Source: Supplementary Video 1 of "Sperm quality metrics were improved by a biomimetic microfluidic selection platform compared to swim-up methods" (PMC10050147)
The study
The authors built a 3D printed microfluidic device for selecting human sperm for assisted reproduction and compared it with the conventional swim-up method. Semen is loaded into an outer reservoir; a circular array of 184 microchannels (600 µm high, 7.5 mm long, with ridges along the walls), prefilled with clear sperm buffer, leads to a central collection zone. A transparent acrylic sheet closes the chip so that it can be viewed under a microscope.

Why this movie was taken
Apparently to show live human sperm in the device. It is a transmitted-light view with no fluorescent marker evident; the colours do not report a marker. The supplement describes a before (left) and after (right) comparison for the motility-only device, but the frames seen show one undivided field, so the exact stage and position are unsure. Long lines cross the field; they are unlabelled and may be channel walls or ridges. No scale bar, clock or frame interval is given.

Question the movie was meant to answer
Where are the sperm in this field, and how do they move over time, including relative to the lines?

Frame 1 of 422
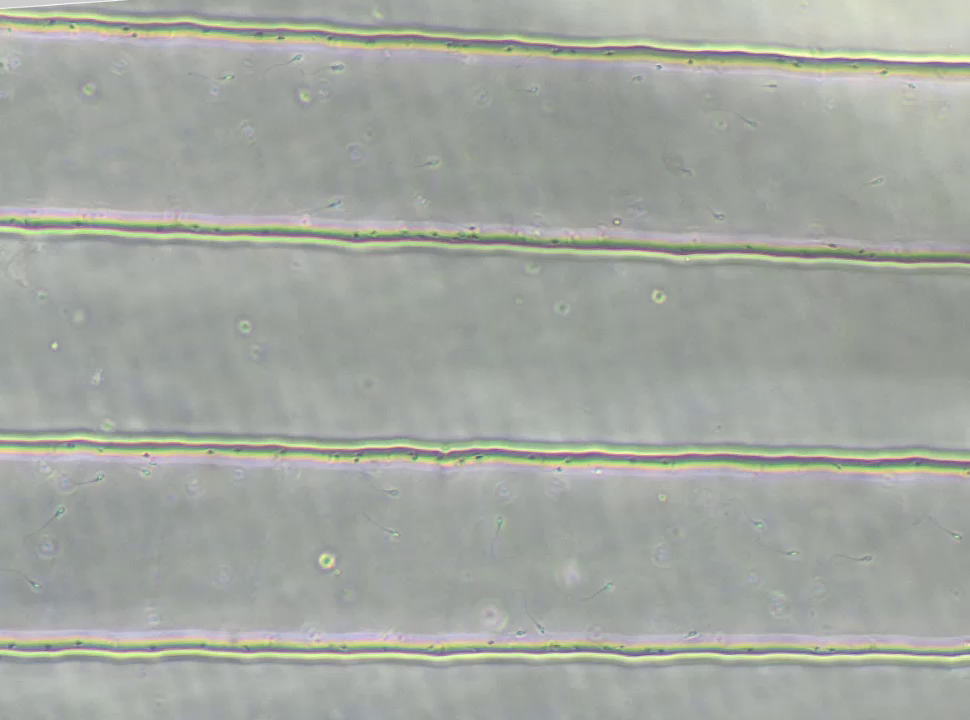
Human sperm are being filmed as they occupy what are probably two microchannels of the selection device. Each cell has a small, DNA-packed head, a midpiece whose mitochondria supply part of its ATP, and a flagellum in which dynein motors slide microtubules to make the bending waves that push the head forward. At this scale viscosity dominates, so a sperm advances only while its flagellum beats. In other studies, sperm that meet a wall tend to stay beside it and follow it. The device exploits self-propulsion: motile sperm should leave the semen for clear buffer, while immotile cells and debris lag behind.

Here, recognisable sperm lie in two of the bands between the lines, while the band separating them holds only a few round bodies and specks, so it is probably solid wall and the lines are channel edges. Small dark bodies dot the sperm-facing sides of these edges, probably heads gathered at the walls. Most sperm with visible tails point their heads the same way along the channel, which could reflect directed swimming or alignment by flow. Blurred rings are probably cells or debris at other depths of the tall channel. One frame cannot show which cells are motile; later positions will test that.

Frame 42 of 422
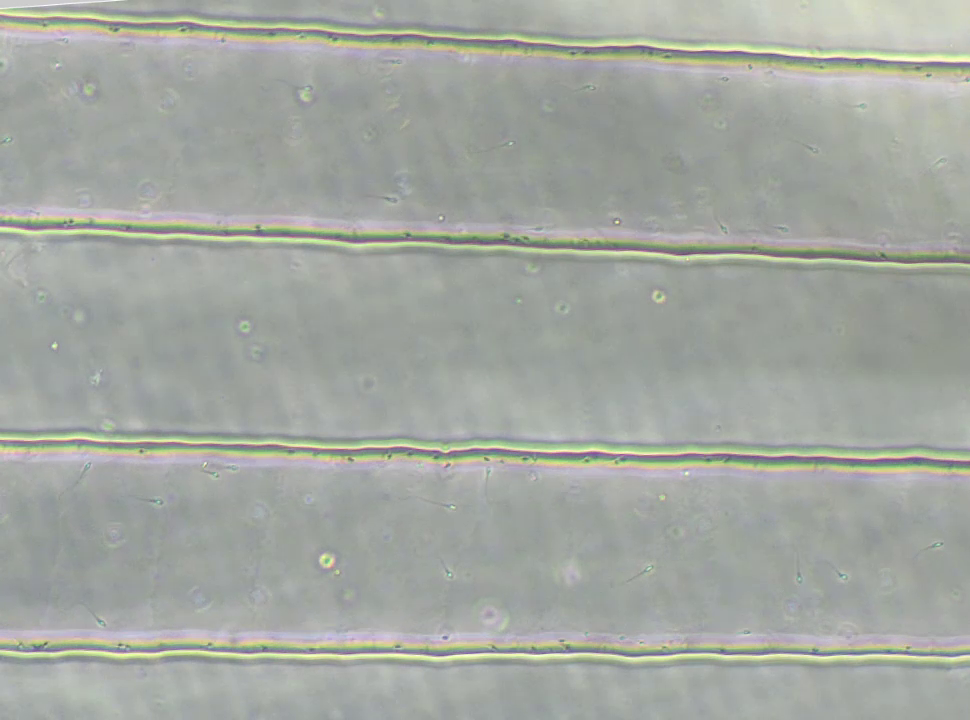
The sperm in these channels are actively swimming, and many use the walls as tracks. Nearly every dark head along the four channel edges has moved steadily along its wall, typically by about one sperm length, so these are wall-following cells rather than stuck ones. Almost all go the same way, but in the lower channel one runs the opposite way along each wall, through the oncoming heads. In other work, hydrodynamic interaction with solid boundaries makes sperm accumulate at surfaces and in corners (PMC7299960).

In the open fluid of the lower channel three neighbours, each moving head first, diverge: one advances along the channel while drifting gently inward, one climbs obliquely to the upper edge, and one slants down toward the lower edge. A shared current would carry neighbours in parallel, so each cell is following its own heading, although a weak flow could still add to their common progress. Their pace is fairly even, as expected where viscosity stops coasting and every advance needs continued dynein-driven bending.

Some blurred rings travel too, so these are probably sperm swimming at other depths rather than debris. The round bodies in the middle band stay put, which supports its being solid wall.

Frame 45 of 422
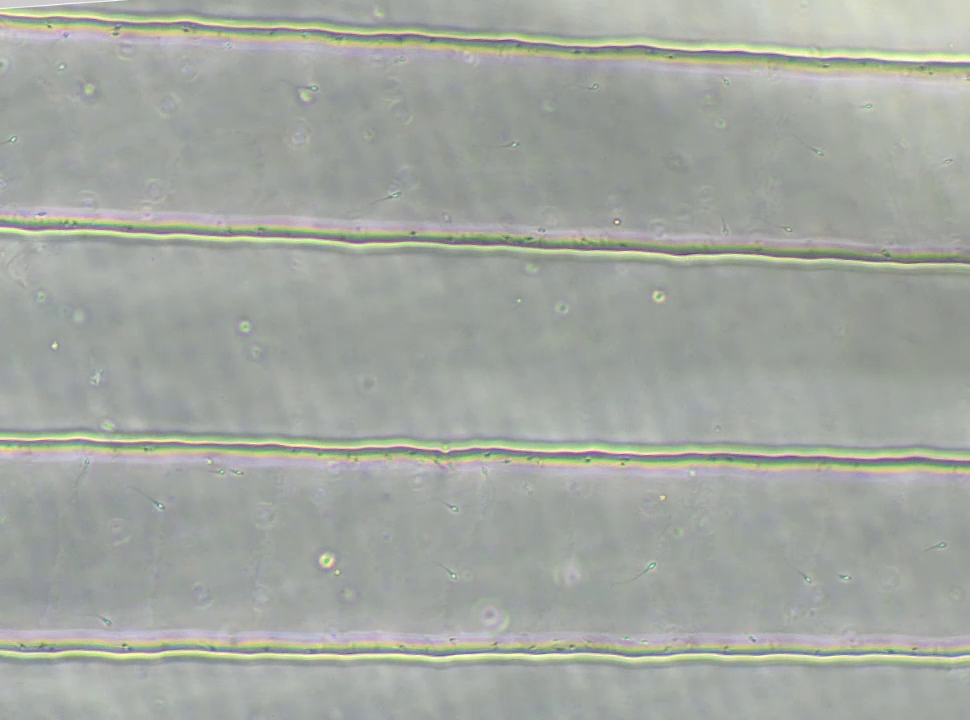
Over these three frames the sperm complete only part of a step forward, but their flagella change shape markedly. A cell just below the upper wall of the lower channel trails its tail along the channel, then swings it to one side as its head tips the opposite way, while the head advances less than a tail's length. A sperm near the lower wall of the upper channel likewise moves its tail from one side to the other. Dynein activity that alternates between sides of the flagellum probably bends the tail back and forth and makes the head yaw. The focal plane also begins to shift here, so a tail that merely fades says nothing about its beat, and with the frame interval unknown beat frequency cannot be read.

Most sperm in both channels still gain ground in the same direction along the channel, while several round bodies among them stay put. This weakens a strong-flow explanation, though those bodies may be stuck. The sperm slanting toward the lower wall now travels nearly parallel to it, possibly starting to follow the wall, but yaw could mimic a turn over so short an interval. Another, facing the upper wall, makes little progress along the channel.

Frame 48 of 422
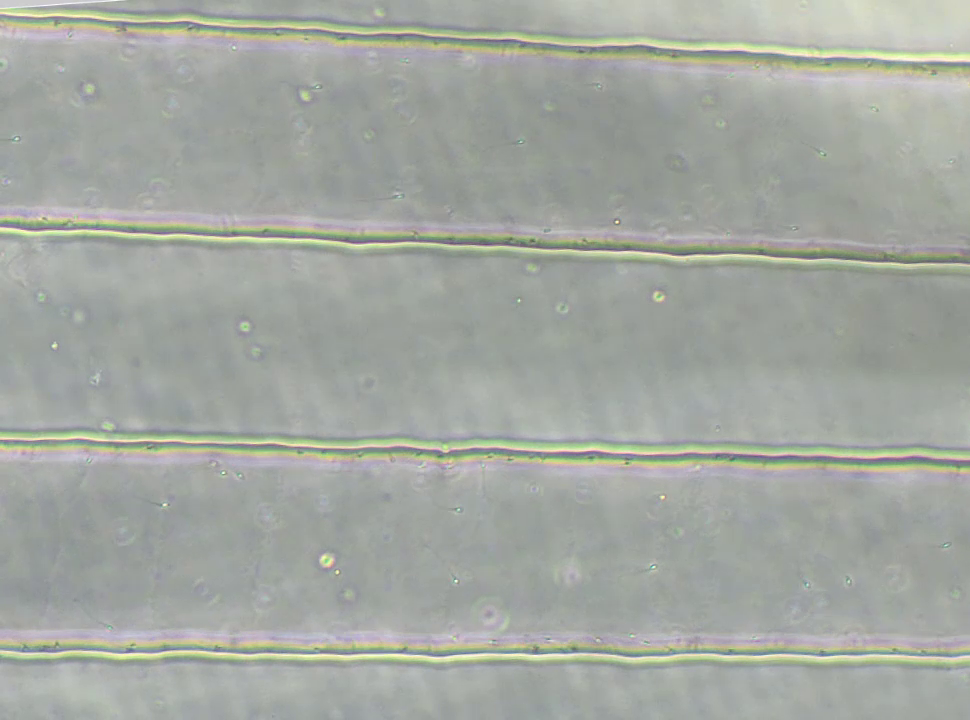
The sperm are turning side-to-side flagellar bending into net forward travel, and the heads wobble along their paths as they go. In the lower channel, a cell in the upper half dips toward mid-channel and then levels as its trailing tail goes from oblique to nearly parallel with the channel; its head zigzags slightly but still gains ground. This fits yaw around a fairly steady heading. Many tails look shorter or fainter and heads look brighter, but stuck round bodies and the channel walls change in step with them, so the focal plane has moved and a shorter visible tail does not mean a weaker beat.

A neighbour below it keeps descending obliquely, so the brief levelling I noted earlier was more likely yaw than the start of wall-following. Another sperm close to the lower wall is still approaching it. Farther along, one cell moves mainly toward that wall while most others in both channels advance lengthwise past stationary round bodies, again favouring individual swimming over a strong shared current.

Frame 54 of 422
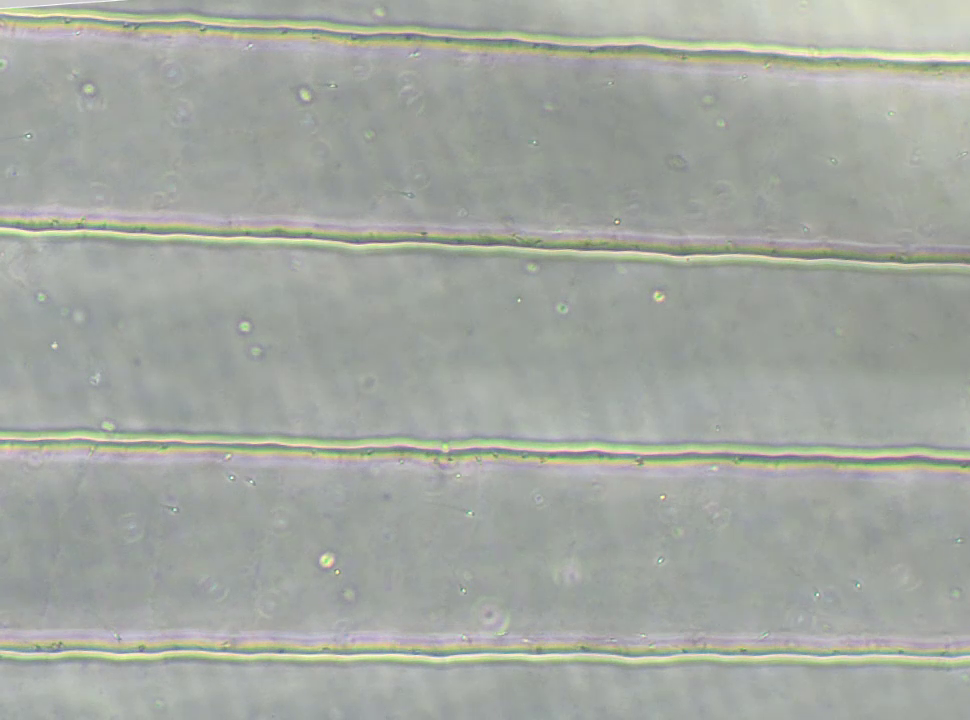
The sperm keep advancing, and one arrival at a wall can be followed closely: a cell slanting down through the lower channel carries its head into the edge zone of the lower wall. It has not yet visibly turned along the wall, so capture of this cell remains a guess. Nearer mid-channel, one neighbour still descends while a cell farther along climbs, each holding its own oblique heading. Just under the upper wall, a close pair advances together, its gap widening only slightly as it drifts inward. A tail behind them swings steep, flattens, then tilts again as its head zigzags forward, so beating continues; many other tails are faint only because the focal plane has shifted.

Across both channels the moving cells gain fairly similar distances lengthwise and most blurred cells at other depths go the same way, so a gentle current could add to their progress. It cannot be strong: one sperm beside the lower wall of the lower channel is going backward against the oncoming heads, and a blurred cell in the upper channel drifts backward too. The shared heading may instead come from entry at one end. The unmoving round bodies cannot settle this if they are stuck to the chip.

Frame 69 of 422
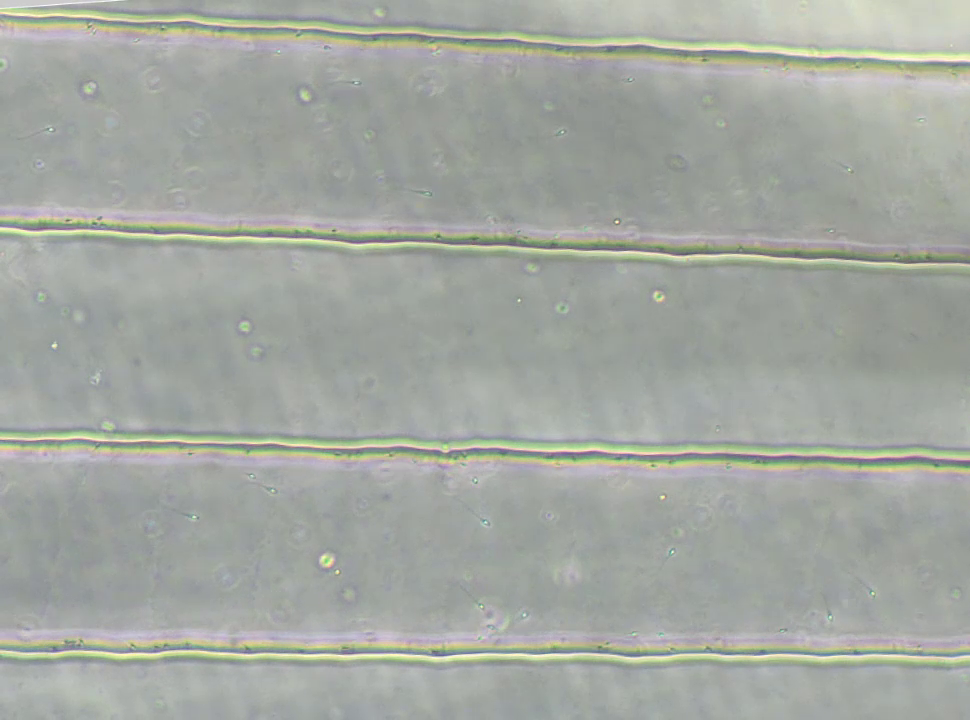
The sperm keep gaining ground in one direction along both channels, but their separate headings are now pulling neighbours apart. The close pair under the upper wall of the lower channel no longer travels in step: the leader dips inward while its follower runs nearly lengthwise, so the gap widens. Farther along, two cells keep descending toward the lower wall while one climbs, as expected if each flagellum steers its own cell. Another sperm now points obliquely away from the lower wall with its tail trailing toward it; it probably swam off that wall, so contact need not mean lasting capture. Most dark heads at the edges, however, keep filing along their walls.

Most blurred cells at other depths advance by a similar lengthwise step, but one in the upper channel goes backward by about as much, so the common course need not come from a current. Entry from one end could also select cells heading this way. In other work, sperm near walls turn upstream in shear flow (PMC4031982); with heads leading the travel in both directions here, flow alignment is not needed to explain the headings.

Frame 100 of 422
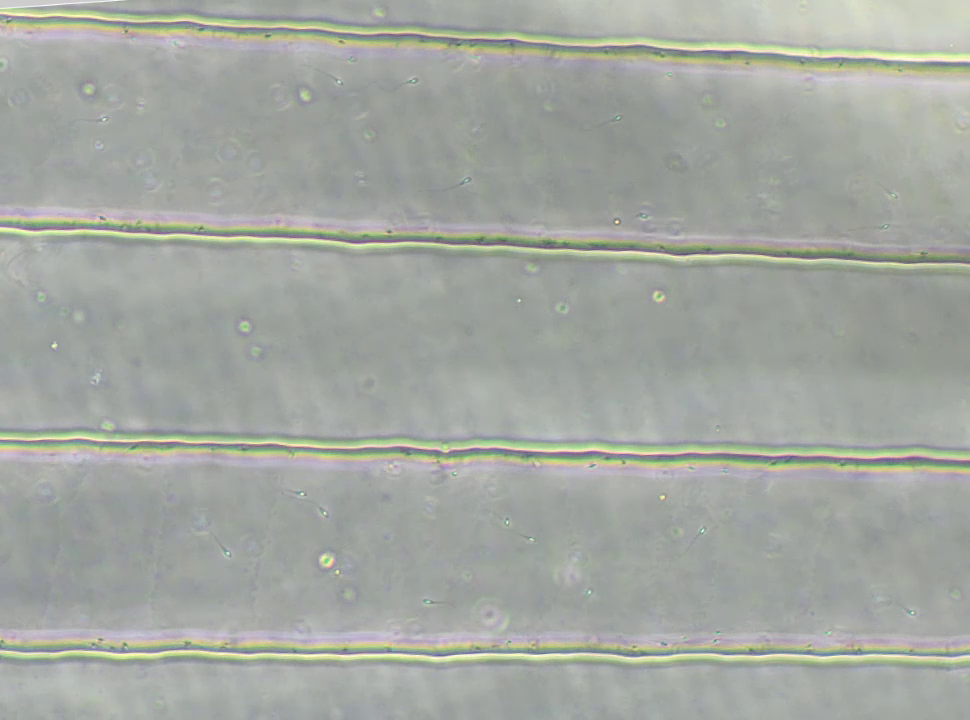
A sperm now leaves a wall while swimming against the common direction. It comes from the edge zone of the lower wall in the lower channel, where a backward-going cell had been running along the wall, and ends well clear of it head first, its tail trailing behind. It covers roughly as much length as many forward swimmers, and it slows somewhat rather than speeding up once clear of the wall. A strong shared current should slow such a cell relative to the others, so flagellar propulsion probably dominates. In the upper channel, blurred cells at another depth also travel backward.

The walls hold most of their cells while a few come and go. The dark heads keep filing along the edges as a descending neighbour passes the backward swimmer and sinks into the same edge zone, and the sperm I suspected of leaving that wall keeps moving inward and forward.

The close pair under the upper wall goes on drawing apart, though slowly. Farther along, a trailing cell descends steeply and closes on its leader, so headings can also bring neighbours together.

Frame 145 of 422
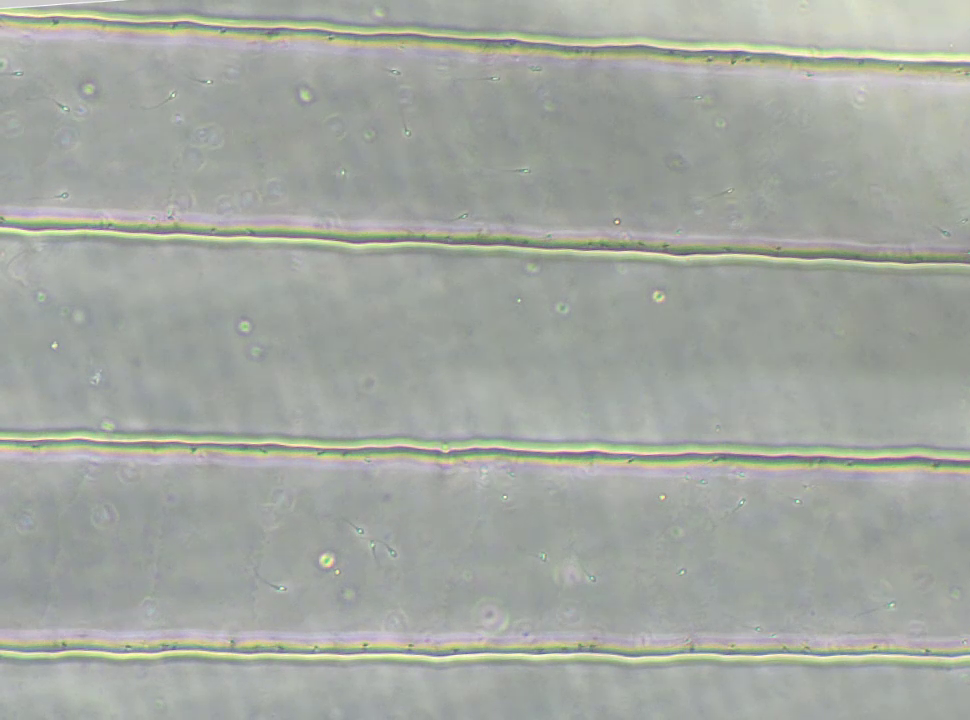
The sperm keep swimming steadily, and the walls release a few cells and receive others while most edge cells simply run on along them. In the upper channel, one cell emerges from the lower wall's edge zone and moves obliquely inward head first, while farther along another descends toward the same wall. In the lower channel, a head near the lower wall has probably left it too. In other studies, sperm scatter where a wall turns a corner or steps (PMC4448824), so wall texture may help here, though I cannot resolve the encounters.

Two neighbours near the upper wall of the upper channel hold even paces but opposite slopes, one climbing and one sinking, as expected of independently steering flagella. In the lower channel, the trailing cell that was closing on its leader now falls behind, so that approach was temporary.

A second sperm travels backward in the lower channel, first along the upper wall and then obliquely off it. Only its compact head is visible, but it moves as fast as the forward swimmers around it, so it is swimming actively rather than lagging. With the first backward swimmer still crossing the channel, this leaves little room for a strong forward current.

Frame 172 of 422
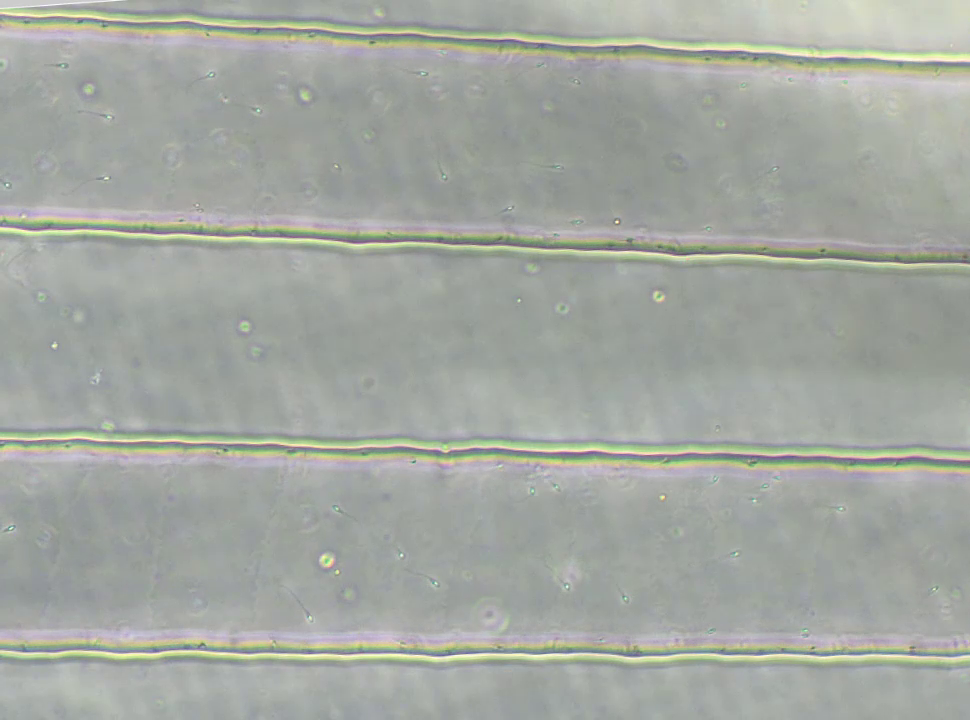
Two sperm in the lower channel meet nearly head-on and swim past each other, showing that opposite headings can persist in the same fluid. One continues obliquely forward toward the lower wall. The other travels backward and toward the upper wall, and ends head first with its tail trailing. Their heads briefly overlap and then separate with no visible sticking or lasting turn, so they probably passed at slightly different depths.

The backward swimmer covers about as much ground as the forward one and a nearby descending neighbour. A strong forward current would have made these distances unequal, so any flow here must be weak, and dynein-driven propulsion explains most of the travel. Most cells still head forward, which fits entry from one end better than strong carriage by flow.

In the lower channel, several descending cells keep nearing the lower wall. A steep descender in the upper channel does too, while a cell just above its lower wall continues almost lengthwise, possibly guided by that wall.

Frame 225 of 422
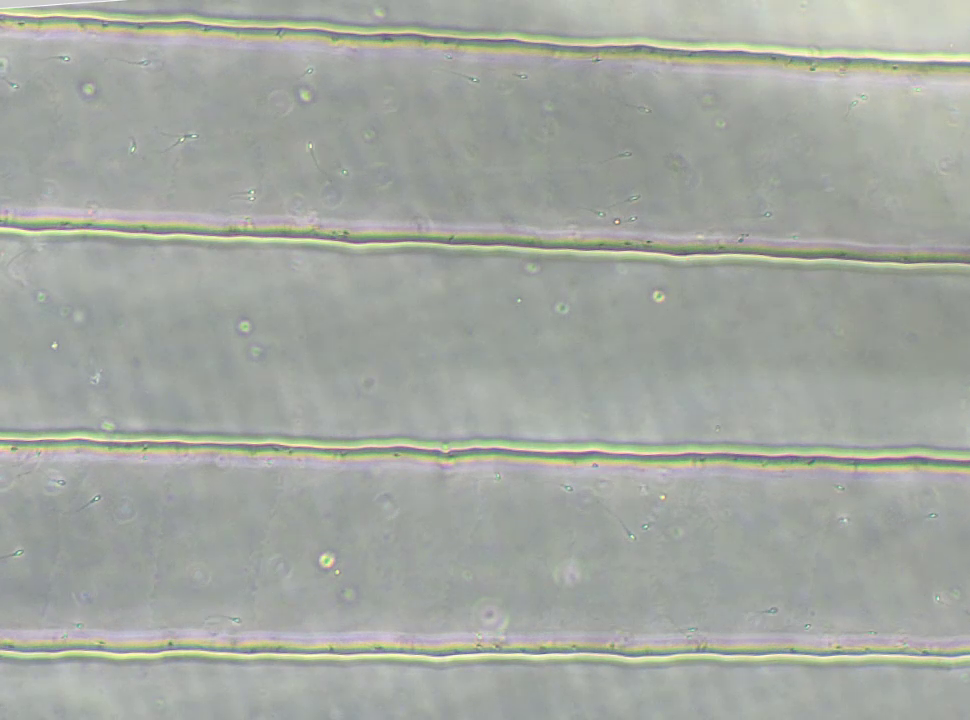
The sperm keep swimming at steady paces, and following the walls remains the commonest course. Dark heads file along all four edges, nearly all in the common direction. Just inside the lower wall of the lower channel, one cell travels nearly parallel to it for more than a tail's length; ahead of it, another emerges from the edge zone and then levels to run lengthwise, tail trailing. In other work, hydrodynamic interaction with solid boundaries helps hold sperm near surfaces (PMC7299960). The first cell progresses about as fast as a neighbour climbing through mid-channel, and wall cells in general are only slightly slower than those in open fluid, so the wall brakes them little.

The backward swimmer now crosses the channel, meets the upper wall almost head-on, then swings round and runs backward along it against the oncoming heads. A descending sperm that had been heading forward enters the lower edge zone and carries on forward there. Each keeps the lengthwise direction it brought, as expected if the angle of arrival decides which way a cell turns at a wall. Their opposite courses again favour self-propulsion, while most new arrivals still head forward.

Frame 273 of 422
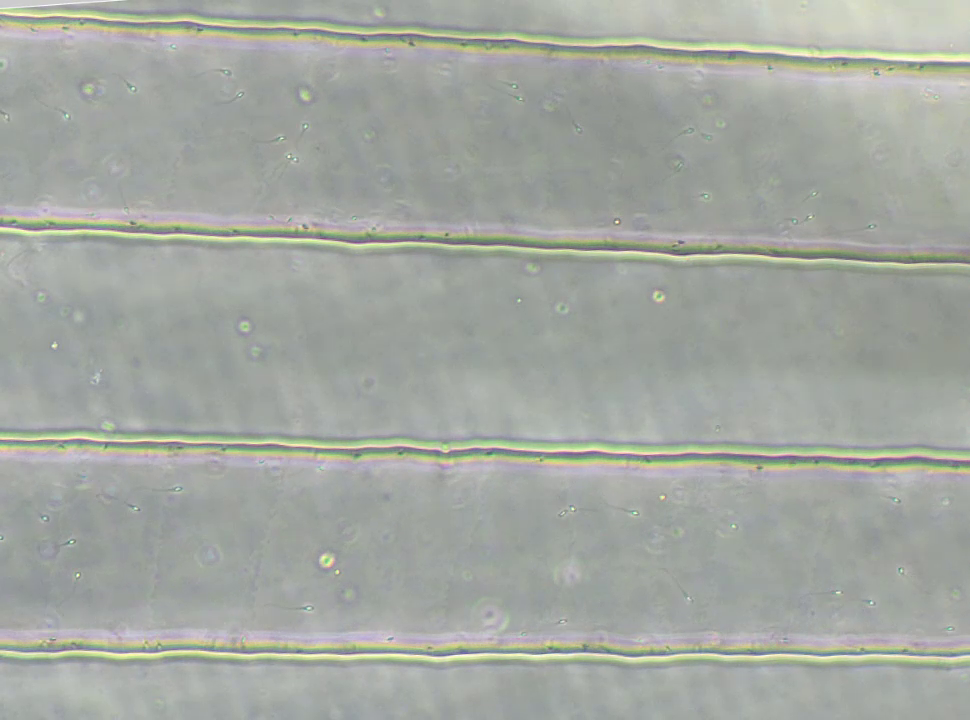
The sperm are still steered by their own flagella, and beside the lower wall of the lower channel a few cells leave while most keep filing along it. One cell leaves that edge zone and climbs steeply toward mid-channel, head first with its tail behind. It gains almost no length along the channel while its neighbours advance more than a tail's length. A shared current should have carried it along too, so any flow at this depth is very weak. Nearby, a descending sperm goes the other way and reaches the same wall.

The sperm that had levelled out beside this wall keeps a steady pace but slowly drifts inward, so this cell was never firmly held. It outpaces a sperm climbing gently through mid-channel; differences in beat or in swimming through depth could explain this.

Below the upper wall, a follower first closes on its leader, then falls back. The leader, which had been climbing, levels and quickens a little, while the follower turns inward. Small changes in flagellar bending probably redirect each cell independently.

